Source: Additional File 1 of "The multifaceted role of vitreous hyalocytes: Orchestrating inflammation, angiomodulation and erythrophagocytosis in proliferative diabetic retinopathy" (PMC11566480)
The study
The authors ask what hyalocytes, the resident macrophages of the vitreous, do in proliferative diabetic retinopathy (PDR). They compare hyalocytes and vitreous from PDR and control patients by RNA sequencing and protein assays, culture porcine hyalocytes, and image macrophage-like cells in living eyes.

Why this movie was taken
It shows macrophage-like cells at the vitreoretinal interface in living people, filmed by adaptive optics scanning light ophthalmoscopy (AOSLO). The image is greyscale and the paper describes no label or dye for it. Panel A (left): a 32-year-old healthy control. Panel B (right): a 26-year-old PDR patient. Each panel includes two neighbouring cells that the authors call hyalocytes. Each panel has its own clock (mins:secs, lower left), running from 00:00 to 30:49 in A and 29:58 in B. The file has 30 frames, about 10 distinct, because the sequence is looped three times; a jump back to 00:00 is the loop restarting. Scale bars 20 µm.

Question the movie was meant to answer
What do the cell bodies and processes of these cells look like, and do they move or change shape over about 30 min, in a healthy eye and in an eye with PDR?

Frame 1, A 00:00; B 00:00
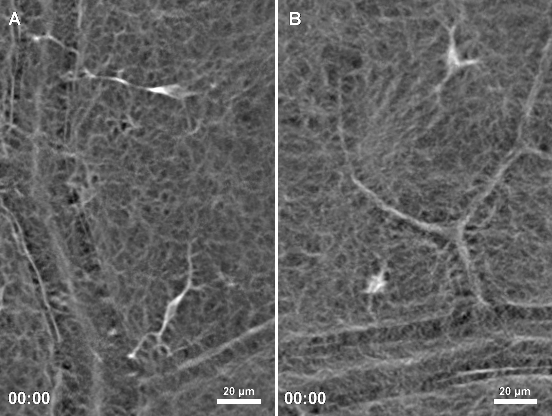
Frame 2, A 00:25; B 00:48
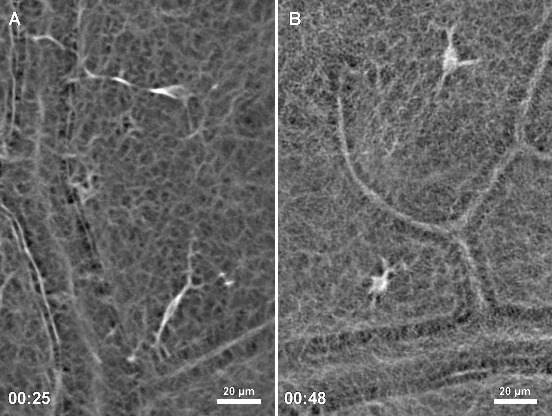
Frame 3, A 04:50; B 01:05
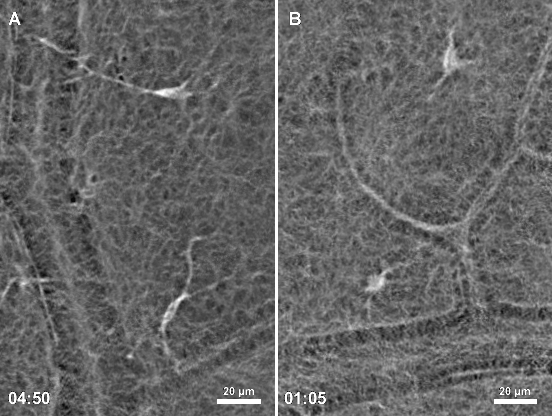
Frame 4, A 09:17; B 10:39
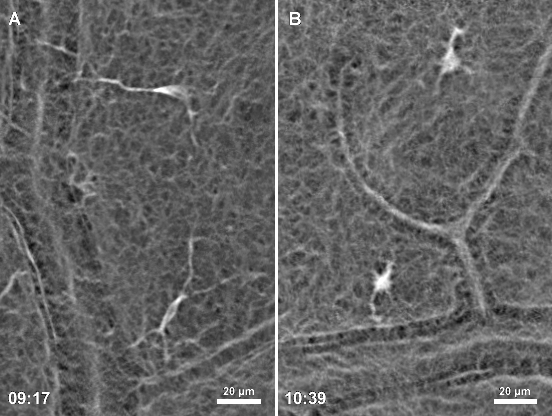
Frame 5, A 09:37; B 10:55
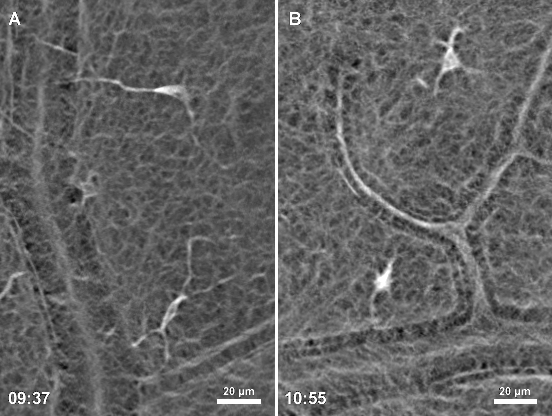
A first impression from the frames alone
A faint arm points toward the capillary junction early on, and the cell body later shifts the same way. Seen: no long arm at B 00:00, a short sideways arm of about 8 µm at 00:48, and a faint beaded line traceable about 20 µm toward the capillary junction at 01:05. It is not seen at 10:39 or later. By 29:13 the body lies several µm nearer that junction. Inference: a thin exploratory process may have sampled the path the body later took, so that probing comes before a slow directed shift. The apparent lengthening within seconds is too fast for ordinary growth, so most of the arm probably existed already and came into focus. The match in direction is one event in one cell and could be chance.

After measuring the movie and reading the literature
Eye immune cell reaches out, then moves over
In one diabetic eye, one of two immune cells filmed briefly showed a faint thin arm, and half an hour later its body had moved about 8 µm roughly that way, but its strongest arm pointed elsewhere and the match may be chance.

Hyalocytes are macrophages on the inner surface of the retina. The first reader saw a faint arm reach from one PDR cell toward a capillary junction and noted that the body later moved the same way, suggesting that probing precedes movement. The key test, whether arm direction predicts movement over many cells, cannot be run: this is one event, in 1 of 4 cells, and there is no other movie.

The observation holds. The loops are identical copies, leaving ten images. At 01:05 a bent line about 19 µm long leaves the cell's upper right corner, and a search corrected for choice of direction finds it unusual against background (p=0.0075). At 00:48 the near half is clear but the far half weak, and the corrected search gives p=0.09. A straight-line test was not significant in either frame, and both frames are noisy. The arm is absent at 00:00, and its far half is at background from 10:39 on. The body moved 8.1 µm relative to the vessels, 5.6 µm of it after the 10-13 min frames; a second tracker gives 8.8 µm. Both edges moved, so the cell shifted and did not only spread.

The interpretation cannot be decided, and most measurements lean against it. For it: the arm came first, its direction differs from the movement by about 15°, and the body ends on its near part. Against it: the arm was out of view before most of the movement, and 13:29-29:13 was not filmed. The cell's strongest process, unmentioned by the first reader, ran down to the large vessel and was not followed. The three other cells all had long arms yet moved only 1.7-2.8 µm. With three or four random arms, one would fall within 15° of the later path in 23-29% of cases. Guidance and any attraction to the capillary are untested. Lengthening within seconds probably reflects focus or contrast.

The source paper's Fig. 2 displays this cell's shift in its time-coloured map but omits the frames with the arm; the passages read measure neither. The speed, about 0.3 µm/min, is ordinary for human hyalocytes. The nearest opened paper describes reactive mouse microglia whose bodies move along some processes while others retract. The primary human AOSLO study could not be opened.

Verdict: a real but faint arm and a real displacement in one cell, at most a possible human example of known behaviour.

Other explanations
1. Probing, then moving along the probed path. For: order of events, 15° agreement, body now over the near 5-8 µm of the trace, same sequence in reactive mouse microglia. Against: n=1, arm missing in between, strongest arm not followed, three other long-armed cells did not follow theirs, 13:29-29:13 unfilmed. About 15%.
2. Background texture, nerve-fibre or glial strand, or averaging noise. For: frames 2, 3 and 6 have the most fine noise, noisy patches near the far end, straight-ray test not significant, corrected p=0.09 at 00:48. Against: corrected p=0.0075 at 01:05, joined to the cell. About 15% for the whole arm.
3. Release of the downward, vessel-reaching process lets the body shift. For: arm present at 13:29, gone at 29:13, body then compact and displaced. Against: order inside the gap unseen and the movement is largely sideways to that arm. About 5%.
4. Drift or warping: rejected; vessels stay within 0-2 px while the cell moves about 18 px.
Focus: apparent lengthening within 17 s is better read as focus or contrast change than growth (inference; no depth data).

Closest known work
Nearest opened: PMC12782555: reactive mouse microglia in prion-infected slices extend processes in several directions, then somas translocate along some while others retract. Same sequence; differs in species, tissue, disease and number of cells. What would be left as new is only one unproven example in a living human eye.
PMC11377362 (opened): hyalocyte review; human AOSLO projections extend and retract, movement 0.23 ± 0.29, maximum 2.0 µm/min. Same cell and method; passages read do not link arm direction to body movement.
PMC8973177 (Migacz 2022, primary human AOSLO study): tried, unavailable, so it may already report such a link. PMC9831111: unavailable.
PMC7556865 (opened): label-free AOSLO of mouse retinal myeloid cells with motile processes; no direction test in passages read.
PMC8608893 (opened): retinal microglia somas show persistent random walk in culture.
PMC11566480: the source (opened).

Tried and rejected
Straight-ray contrast test: not significant; kept as evidence against, supplemented by bent-path and shape-matched nulls and a direction-corrected null. Retina-fixed path score at 29 min: high because the body had moved there, so not a lasting strand. First tracking of the other cells jumped between objects in the upper control cell and was pulled by arms in the upper PDR cell (6.4 µm); replaced by a body-core tracker. The two trackers agree on distance for the lower control cell (2.5 and 2.8 µm) but not on direction (-17° and -59°), so no direction test across cells is reliable. Drift and loop splice rejected. Still missing and not possible here: focal stacks, frames between 13:29 and 29:13, and many moving cells.

